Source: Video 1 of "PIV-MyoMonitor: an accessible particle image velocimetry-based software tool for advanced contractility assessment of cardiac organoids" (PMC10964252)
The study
The authors write software that measures contraction from ordinary videos of heart models grown from human induced pluripotent stem cells (hiPSCs), by comparing small image windows between consecutive frames (particle image velocimetry, PIV).

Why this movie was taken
It is an example of the software's output for a cardiac organoid. A single panel shows a grey-scale transmitted-light video of an organoid, with no drug treatment mentioned. The green marks are not fluorescence: they are calculated displacement velocity vectors, showing the direction and size of apparent motion between frames. Organoids were generally recorded at day 30; the cell line for this one is not stated. A frame number is printed above the image (1 to 43). Frame interval is not given; a scale bar is at lower right, its label hard to read.

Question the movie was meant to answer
Where, when and in which direction does the organoid move, and do the calculated vectors match visible motion?

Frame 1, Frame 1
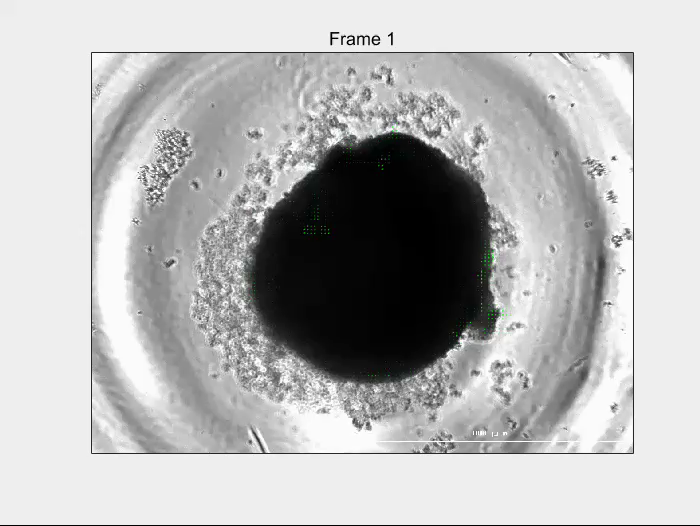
The organoid's phase cannot be read from this one frame: short displacement vectors lie in patches along its rim, mostly on one flank and its small bud, with another patch inside the dark core. They suggest slight rim motion rather than full rest, but whether the tissue is shortening, recoiling or settling needs the next frames.

The organoid is a compact ball of hiPSC-derived heart tissue, so thick that transmitted light barely passes through it. Around it lies a loose collar of granular, rounded cells and clumps, probably shed or dying cells, on the floor of a round well. In such organoids generally, pacemaker-like cardiomyocytes depolarise spontaneously (hiPSC-derived nodal-type clusters can pace other heart cells, PMC5644063), gap junctions carry the action potential to neighbours, and calcium entering through L-type channels triggers sarcoplasmic reticulum release. Calcium then frees actin for myosin, sarcomeres shorten, and calcium reuptake by SERCA lets the tissue relax. None of these molecules is labelled here; the movie reads only their mechanical result.

The test is whether the tissue shortens together or only in places, and whether it recoils. The rim, the bud and the cells touching them should report this best. The dark core offers almost no texture to track, so isolated vectors there may be noise, and their absence does not prove the core is still.

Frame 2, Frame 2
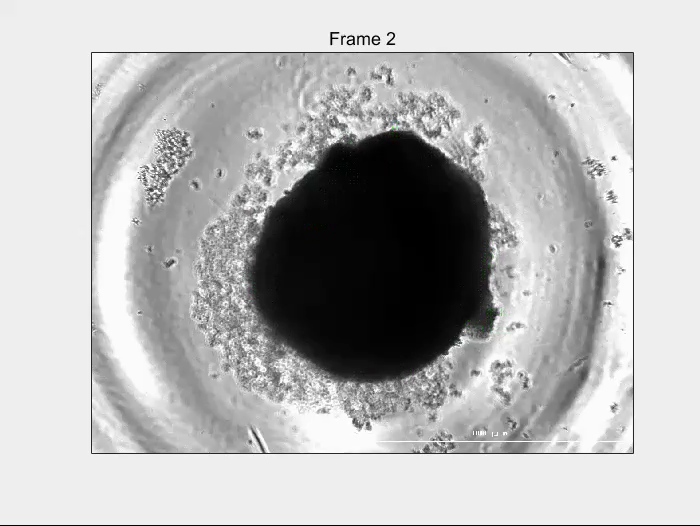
The organoid changes shape between these two frames, so tension in it is changing and my frame 1 posture was not a settled one. Its upper lobe moves outward by about 1.5% of the organoid's radius while the lower edge and the lower side of the flank bud draw in by a similar amount, and the bud-side shoulder flattens slightly. The silhouette shrinks by about half a percent. The wider well stays still, but the innermost collar cells shift very slightly inward with the edge, so this is tissue movement and not movement of the dish or camera.

Uneven reshaping would fit cardiomyocytes shortening in some regions while softer or non-muscle tissue is displaced. It would equally fit a distended organoid settling after a beat that began before the movie. One step cannot separate these, and some tilting is possible.

The vectors are fainter and fewer now, although the outline has just moved. Frame 1's marks sat along several of the edges that shifted, so each overlay may describe the step to the following frame. If so, movement is now slowing.

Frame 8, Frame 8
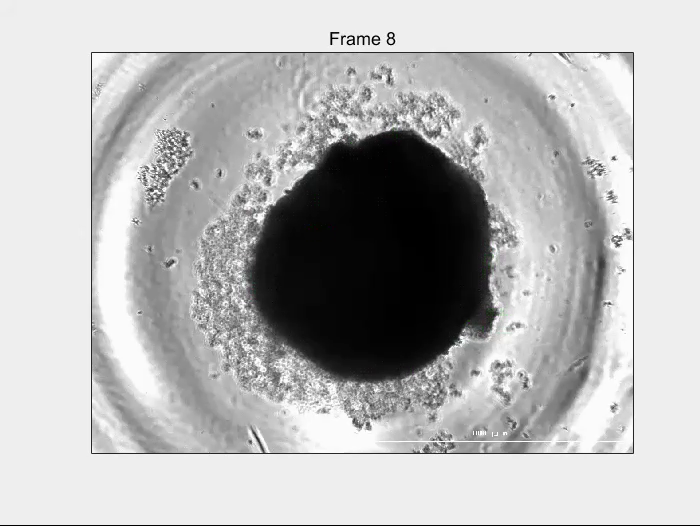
The organoid is almost mechanically quiet over this interval, apart from a very slow settling. Its outline, the notch beside the upper lobe and the flank bud hold nearly the same position through frame 8. The lower edge and bud creep inward and the lobe outward by less than half a percent of the radius, in the same direction as the frame 1 to 2 change. This supports the earlier suggestion that movement was slowing at frame 2.

The likeliest reading, still a guess, is that the frame 1 to 2 change was the tail of a relaxation and the tissue is now in its diastolic pause. A fading creep in one direction suits a soft, viscous tissue settling toward its resting shape better than a held contraction. Cytosolic calcium would then be low and few cross-bridges cycling, while pacemaker-like cells drift toward threshold.

Tiny vectors persist along the flank and bud. They may report this creep, or tracking noise at high-contrast borders, and give no sign of a local beat.

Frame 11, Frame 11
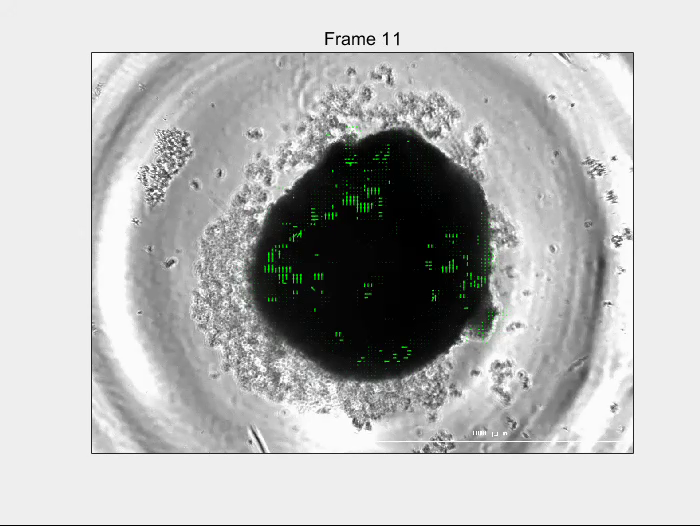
The organoid has begun a weak active movement: its outline is still at frame 9, shifts at frame 10 and is held at frame 11. The upper lobe, notch and upper side of the flank opposite the bud push outward by about 1% of the radius or less, while the lower edge draws in slightly. The collar cells touching the organoid move inward on every side, by a very small amount. An inward pull all around, with the lobe squeezed out, fits cardiomyocytes shortening against a nearly incompressible mass, so this is probably the start of a weak contraction. Calcium release and cross-bridge cycling would drive it, but nothing here reports them.

A faint patch of vectors beneath the notch at frame 9 disappears at frame 10, one step ahead of the movement and its pause. That supports the forward-step reading, although most of the patch lies in featureless tissue and cannot mark a pacemaker site.

Vectors then appear abruptly at frame 11 on both flanks, the bud and across the core, so more movement should follow. The longest are the least trustworthy. They form disconnected, mostly vertical clusters in the nearly black core, as mismatched windows would, so they do not map local force.

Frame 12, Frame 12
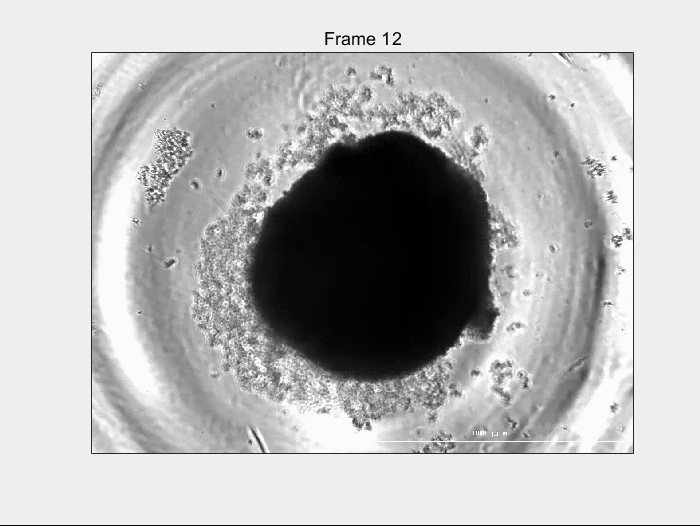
The organoid springs back in this single step, most likely the recoil of the weak contraction seen at frame 10. The upper lobe drops by 1 to 2% of the radius, below its quiet position. The flank opposite the bud bulges outward by about 1%, the bud moves outward and the bud-side shoulder fills out a little. The silhouette grows by nearly half a percent, and the collar cells beside the organoid are pushed outward. Growth in most directions fits muscle letting go, with calcium reuptake and cross-bridge detachment releasing tension stored in the deformed tissue. Tilting could account for part of it.

The overshoot past the quiet shape is unexpected for purely passive relaxation, so the tissue may swing or rock on its support before settling.

The movement predicted by frame 11's vectors does occur, which strengthens the forward-step reading. However, the whole picture, including the still well and the black core, is refreshed at this frame, probably by the recording's compression. That refresh probably explains frame 11's long core vectors, which match no edge movement. Vectors have now almost vanished, so little movement should follow.

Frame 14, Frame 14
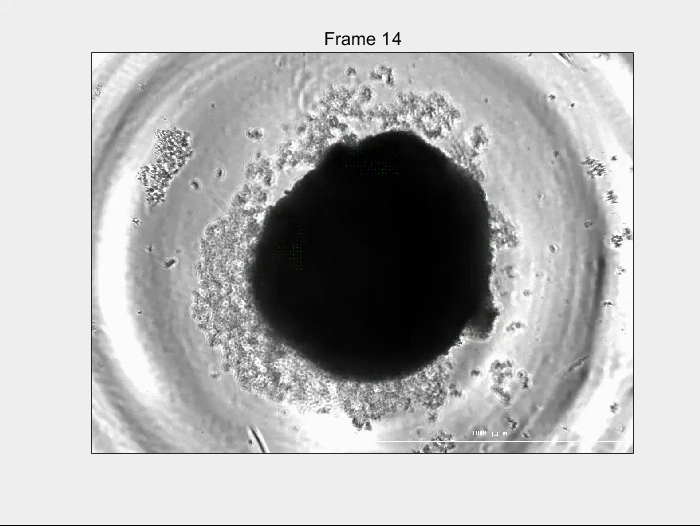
The organoid holds its frame 12 shape exactly at frame 13, then settles toward its quiet-phase shape at frame 14, so it is probably finishing relaxation. The flank opposite the bud, which had bulged, draws in by a little over 1% of the radius, and the lower edge moves outward by a similar amount, back to where it rested. The bud-side shoulder pulls in very slightly. The collar cells near the bulging flank return with it, while the wider well is still. Regional return of the parts that were displaced fits elastic tissue losing its distortion as cross-bridge number falls. So exact a match at frame 13 may be a repeated video frame, so it does not prove that tension was held.

The still step fits the few vectors at frame 12, and those that return at frame 13 precede the next change, again consistent with a forward-step overlay. They predict its timing better than its location: the marks favour the notch and the bud's flank, but the opposite flank and lower edge move most. At frame 14, many of the faint marks lie inside the dark core, where they cannot securely locate contracting tissue.

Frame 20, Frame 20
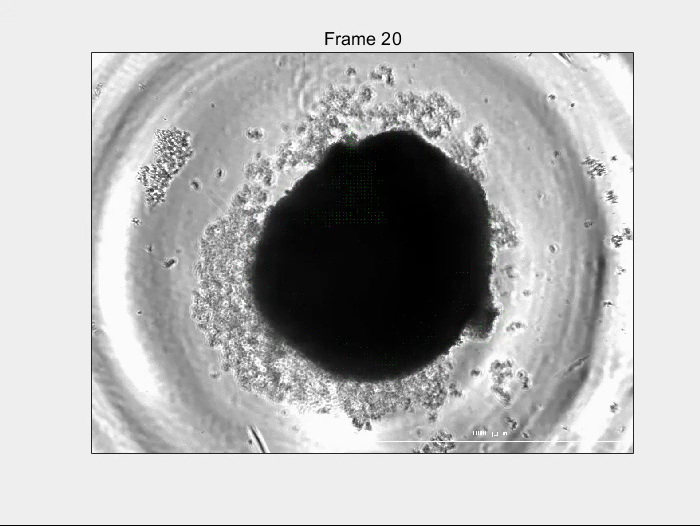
The organoid completes a last slight settling at frame 15 and is then still through frame 20, so it is most likely in its diastolic pause. Its lobe, notch, lower edge and bud keep the same positions to within a very small fraction of the radius, and the collar cells are also at rest. The posture closely resembles the one held through frames 4 to 9, so the tissue returned to the same shape after the weak movement at frames 10 to 14. That favours a resting state, with low cytosolic calcium and few cycling cross-bridges, over a held contraction.

At frame 20 faint vectors return at the notch, flanks, bud and lower edge, although the tissue has not shifted. On the forward-step reading, some movement should follow at frame 21. The pattern resembles frame 9, when a similar faint patch beneath the notch came just before the organoid moved. A new beat about eleven frames after the last would suit a regular pacemaker rhythm, though one interval cannot establish it.

Most of the patch beneath the notch lies in featureless core, so it is not reliable evidence of where contraction starts.

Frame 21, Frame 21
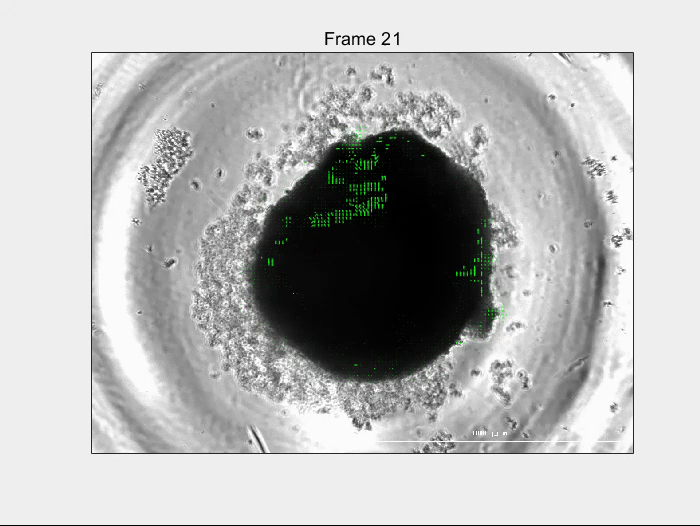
The organoid is beginning to move again after the long pause, probably at the first edge of a contraction. Its outline shifts by less than half a percent of the radius toward the bud's side: the flank opposite the bud draws in slightly and the bud-side margin of the lobe moves out. Most of the neighbouring collar cells move inward by a barely measurable amount. The notch keeps its depth. So small a change would fit the first cardiomyocytes shortening before the rest of the mass is visibly deformed, but slight tilting would look similar.

The small movement predicted by frame 20's faint vectors does occur. Much stronger vectors now mark the notch, flank and bud, so a larger movement should follow at frame 22. Their near-simultaneous appearance would fit an action potential spreading through gap junctions faster than the frame interval, which is inference.

The mostly vertical, stepped bands in the dark core beneath the notch remain unreliable as measures of local contraction. The start falls about eleven frames after the weak movement at frame 10, as a recurring beat would.

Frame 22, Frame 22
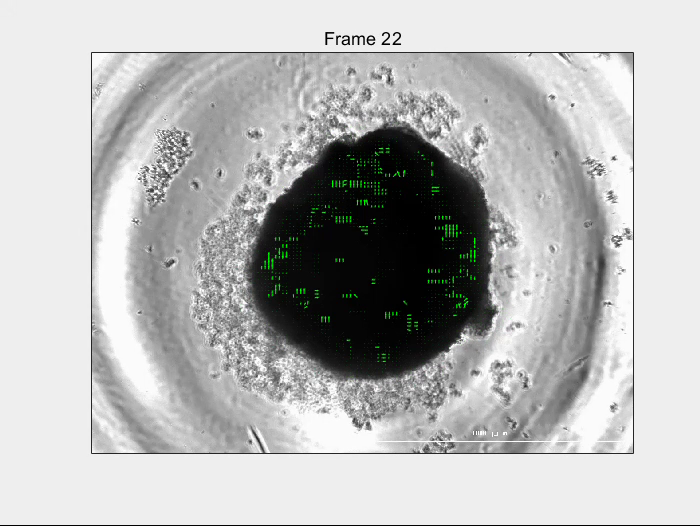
The organoid contracts: this is the clearest shortening so far. The upper lobe is pushed outward by about 3% of the radius and the upper side of the flank opposite the bud bulges with it. The lower edge draws in by about 2% and the bud's flank by about 1%. Across the diagonal from the bud-side shoulder to the opposite lower flank the tissue becomes about 1% shorter, and the silhouette shrinks slightly. Collar cells touching the organoid are drawn inward all around it, while cells farther out in the well are still. A shift or tilt alone would push the collar on one side and pull it on the other, so inward motion on every side favours cardiomyocytes shortening together, with softer tissue squeezed out at the lobe. Calcium release and cross-bridge cycling would drive this but are not reported here.

The weak movement at frame 10 had the same pattern twelve frames earlier, which favours a recurring beat over drift.

Frame 21's largely vertical vectors at notch, flank and bud fit the axis of this movement, supporting the forward-step reading. At frame 22 the marks scatter through the textureless core and leave the outer edge nearly bare, so they predict little rim movement next.

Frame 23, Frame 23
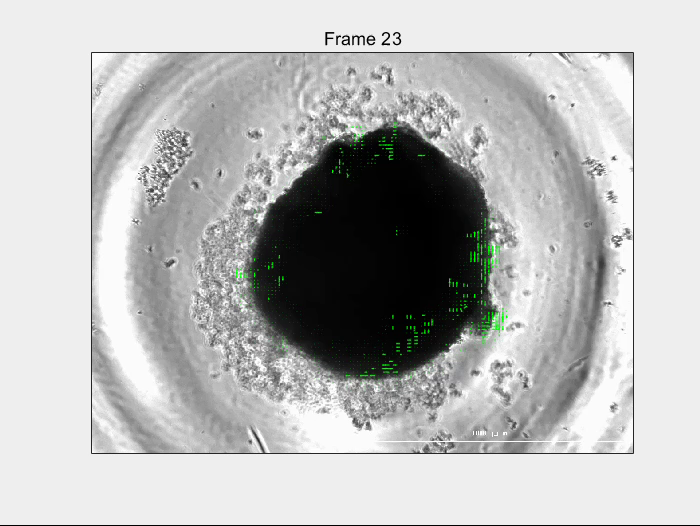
The organoid holds its contracted shape at frame 23: the lobe stays pushed out, the bud-side shoulder flat and the lower edge drawn in, with no further movement of the rim. The neighbouring collar cells also stay in their inward position. Tension is therefore probably near its peak, with shortening and load briefly balanced, although a repeated video image of the same moment would look identical.

The lobe looks crisper and more peaked only because the whole picture is refreshed here, in the still well and the black core as much as in the organoid. A similar refresh came at frame 12, also one frame after a burst of vectors across the core. The scattered core vectors at frame 22 therefore probably report that refresh and not muscle motion.

My forecast of little rim movement was right, and the forward-step reading is stronger. Vectors now gather at the notch, lobe, both flanks, bud and lower edge, so wide rim movement should follow at frame 24. Some spill onto the collar, where windows straddling the organoid's edge may mix the two, although the nearest collar cells do move with the beat.

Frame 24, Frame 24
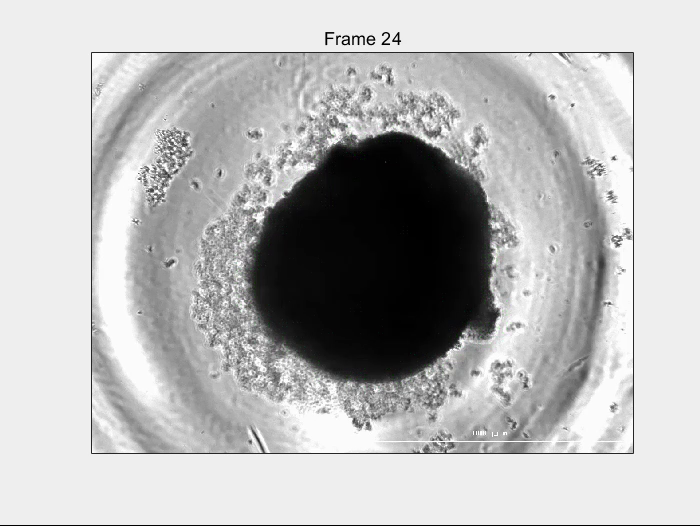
The organoid recoils in its largest single-step movement so far. Its upper lobe drops by about 5% of the radius and loses its peak, while the lower edge, the lower flank opposite the bud, and the bud move outward by 3 to 4%. The bud-side shoulder fills out again. The silhouette grows by about 1%, and the collar cells beside the organoid move outward on every side. General expansion after the inward pull of frames 22 and 23 fits relaxation, with calcium cleared, cross-bridges detaching and the squeezed tissue springing back.

The lobe falls farther than the lower edge moves, so the tissue is slightly shorter along that axis even though it is larger overall. It also passes beyond the shape held before the beat, as at frame 12. A swing or rocking of the whole organoid on its support could add this overshoot.

The wide rim movement predicted from frame 23 occurs, again supporting the forward-step reading. The vertical vectors at flank and bud fit the overall axis, but the horizontal ones at lobe and lower edge do not. Vectors are now nearly absent, so frame 25 should be almost still.

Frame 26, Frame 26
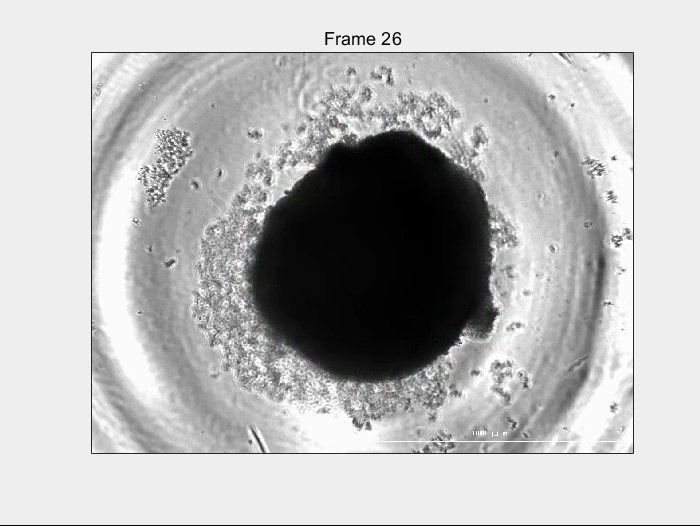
The organoid holds its overshot shape at frame 25, then settles back at frame 26. Its upper lobe moves outward by about 1% of the radius, the lower flank opposite the bud and the bud draw in by 1 to 2%, and the bud-side shoulder pulls in slightly. The silhouette loses the extra area gained at frame 24, and the collar cells return to their resting positions. The outline now closely matches the one held before the beat.

This completes a cycle: inward contraction at frame 22, outward recoil with overshoot at frame 24, and return to rest at frame 26. It repeats the frame 1 to 2 change almost exactly, so that change was probably the end of an earlier beat, as I guessed at frame 8. Tension should now be low, with SERCA having cleared calcium and few cross-bridges attached, though none of this is reported. The match at frame 25 is so exact that a repeated video frame could exaggerate the pause.

Frame 25's stillness and the vectors then appearing at notch, flank and bud, just before this movement, again support the forward-step reading. Frame 26 has almost none, predicting little movement next.

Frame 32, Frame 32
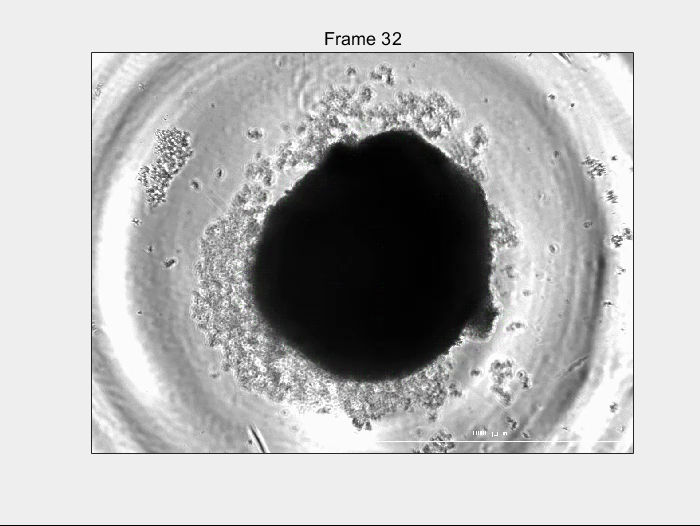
The organoid is mechanically quiet from frame 26 through frame 32, resting between beats. Its lobe, notch, bud-side shoulder, lower edge and bud keep their positions apart from a slow settling of a small fraction of a percent, and the collar cells stay at baseline. The same posture persisted through the frame 15 to 20 pause, so the tissue returns to one preferred resting shape after each active phase. In that state calcium would be low and few cross-bridges cycling, while pacemaker-like cells drift toward threshold. A sustained contraction is unlikely, because the inward pull seen at frames 22 and 23 is absent.

The nearly absent vectors match this stillness, as frame 26 predicted. The few marks at frame 31 lie mainly in the dark core and no rim movement follows at frame 32, so they are probably noise. They do not make a ten-frame series with the earlier bursts. What recurs is a picture-wide refresh at frames 12 and 23, eleven frames apart, which can create vectors in the core but does not explain real movements of the rim at frames 10, 22 and 24. The beat rhythm therefore survives as the better reading.

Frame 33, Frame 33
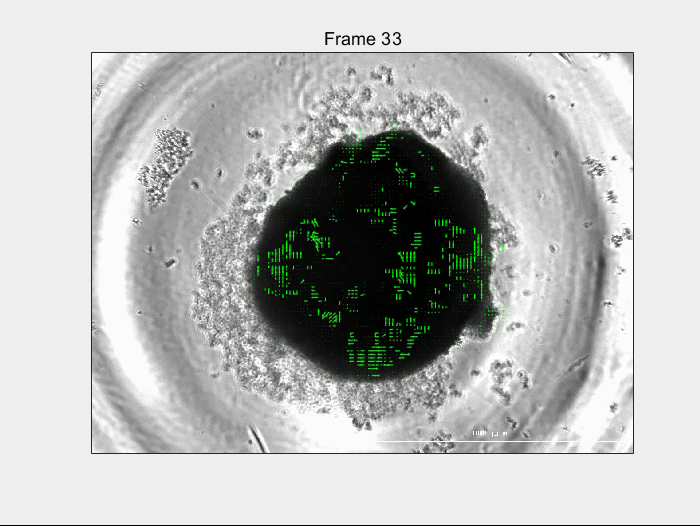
The organoid is still at rest at frame 33 and may be about to beat. Its lobe, notch, shoulder, lower edge and bud match frame 32 exactly, and the collar cells have not moved; the notch only looks shallower because vectors cover it. If pacemaker cells have fired, calcium release and cross-bridge cycling may just be starting, but that remains a guess. The last strong contraction appeared at frame 22, so another near frames 33 to 34 would keep the spacing of about twelve frames seen between frames 10 and 22.

Vectors reappear together at notch, lobe, both flanks, bud and lower edge. On the forward-step reading, the rim should move at frame 34. Near-simultaneous onset would fit electrically coupled tissue, but about two thirds of the marked area lies deep in the textureless core, and neighbouring patches differ sharply in direction. They form no coherent inward or outward pattern and cannot identify contraction.

Similar core-wide scatter came at frames 11 and 22, one step before a refresh of the whole picture. This burst is eleven frames later again, so its core part is probably the same artefact, whatever the rim does next.

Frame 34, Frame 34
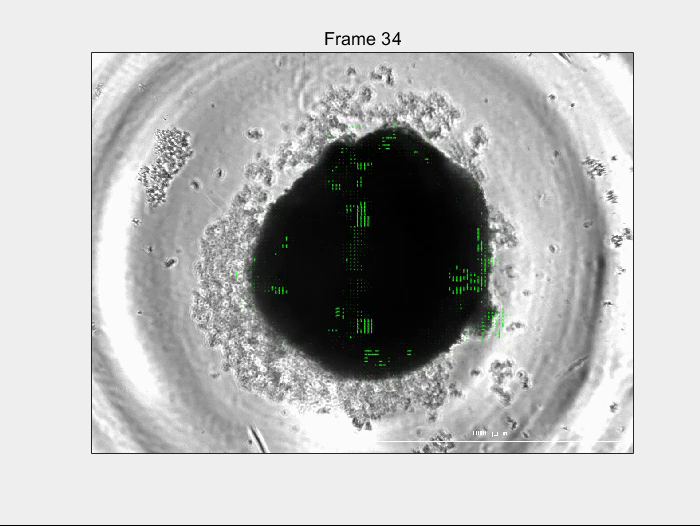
The organoid contracts again in one step. Its upper lobe is pushed outward by about 3% of the radius and the upper side of the flank opposite the bud bulges by about 2%. The lower edge draws in by 1 to 2%, the bud's side draws in and the bud-side shoulder flattens. The diagonal from that shoulder to the opposite lower flank shortens by about 1%, as it did at frame 22, although the lobe-to-base axis lengthens. Collar cells beside the organoid are pulled inward on every side, while the outer well stays still.

This repeats frame 22 twelve frames later in shape, direction and nearly in size, which strongly favours a recurring beat over drift. Cardiomyocytes shortening across the body could squeeze the lobe outward as a softer or less muscular region; tilting alone would not draw the collar in all around.

Movement follows frame 33's vectors, as the forward-step reading predicted, although their mixed directions map it poorly. The whole picture is also refreshed at this frame, as at frames 12 and 23, which probably explains their core scatter. Vectors persist at flank and bud, so movement should follow at frame 35; the band through the textureless core is unreliable.

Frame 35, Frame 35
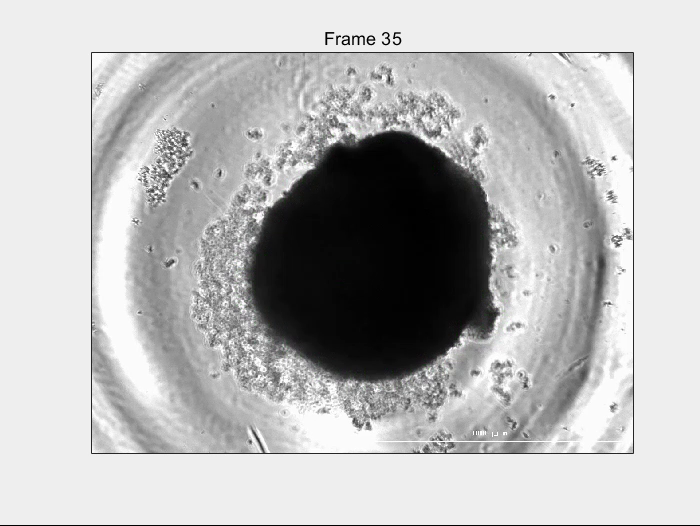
The organoid snaps back in one step as its muscle lets go. Its upper lobe drops by about 3% of the radius and becomes rounder, the bud moves outward by a similar amount, and the lower flank opposite the bud by 1 to 2%. The bud-side shoulder fills out again and the lower edge moves only slightly. The silhouette grows by about half a percent, and the collar cells move outward on nearly every side. Expansion straight after the inward pull of frame 34 identifies this as recoil, probably as calcium is cleared and cross-bridges detach; tilting may contribute.

This repeats the frame 23 to 24 recoil eleven frames later, again passing slightly beyond the resting shape. The overshoot differs in form. At frame 24 the lower side was displaced most, whereas here the flank opposite the bud stays bulged, as at frame 12. The tissue may rebound differently from beat to beat, or the camera may catch the rebound at different moments.

Frame 34's vertical flank and bud vectors fit the axis of this movement, supporting the forward-step reading. Vectors are now absent, so frame 36 should be still.

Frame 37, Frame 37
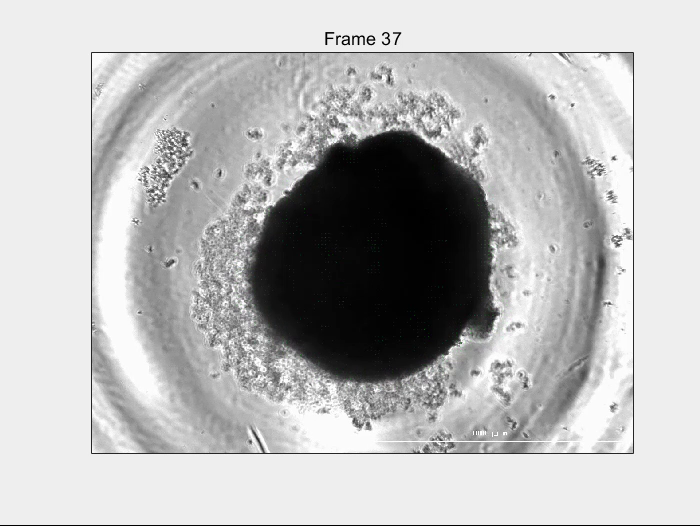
The organoid holds its overshot shape at frame 36, then returns close to its resting shape at frame 37 as the recoil dies away. The flank opposite the bud, bulged since frame 34, draws in by about 1.5% of the radius. The lower edge moves outward by about 1% to where it rested, and the bud-side shoulder pulls in very slightly. The collar cells go back to near baseline. The lobe hardly changes and the notch keeps roughly the same depth.

This follows the same order as frames 22 to 26: inward contraction, abrupt recoil with overshoot, one still frame, then settling. It matches the frame 13 to 14 settling almost point for point, so the frame 10 to 14 movement was probably a complete, weaker beat. Calcium reuptake and cross-bridge detachment would permit the return, but are not reported. The exact match of frames 35 and 36 may be a repeated video frame.

Frame 36's vectors at the notch and flank precede the reshaping, consistent with the forward-step reading; those in the dark core remain unreliable. Frame 37's marks are faint and scattered, so the tissue should now stay quiet, as it did after frame 26.

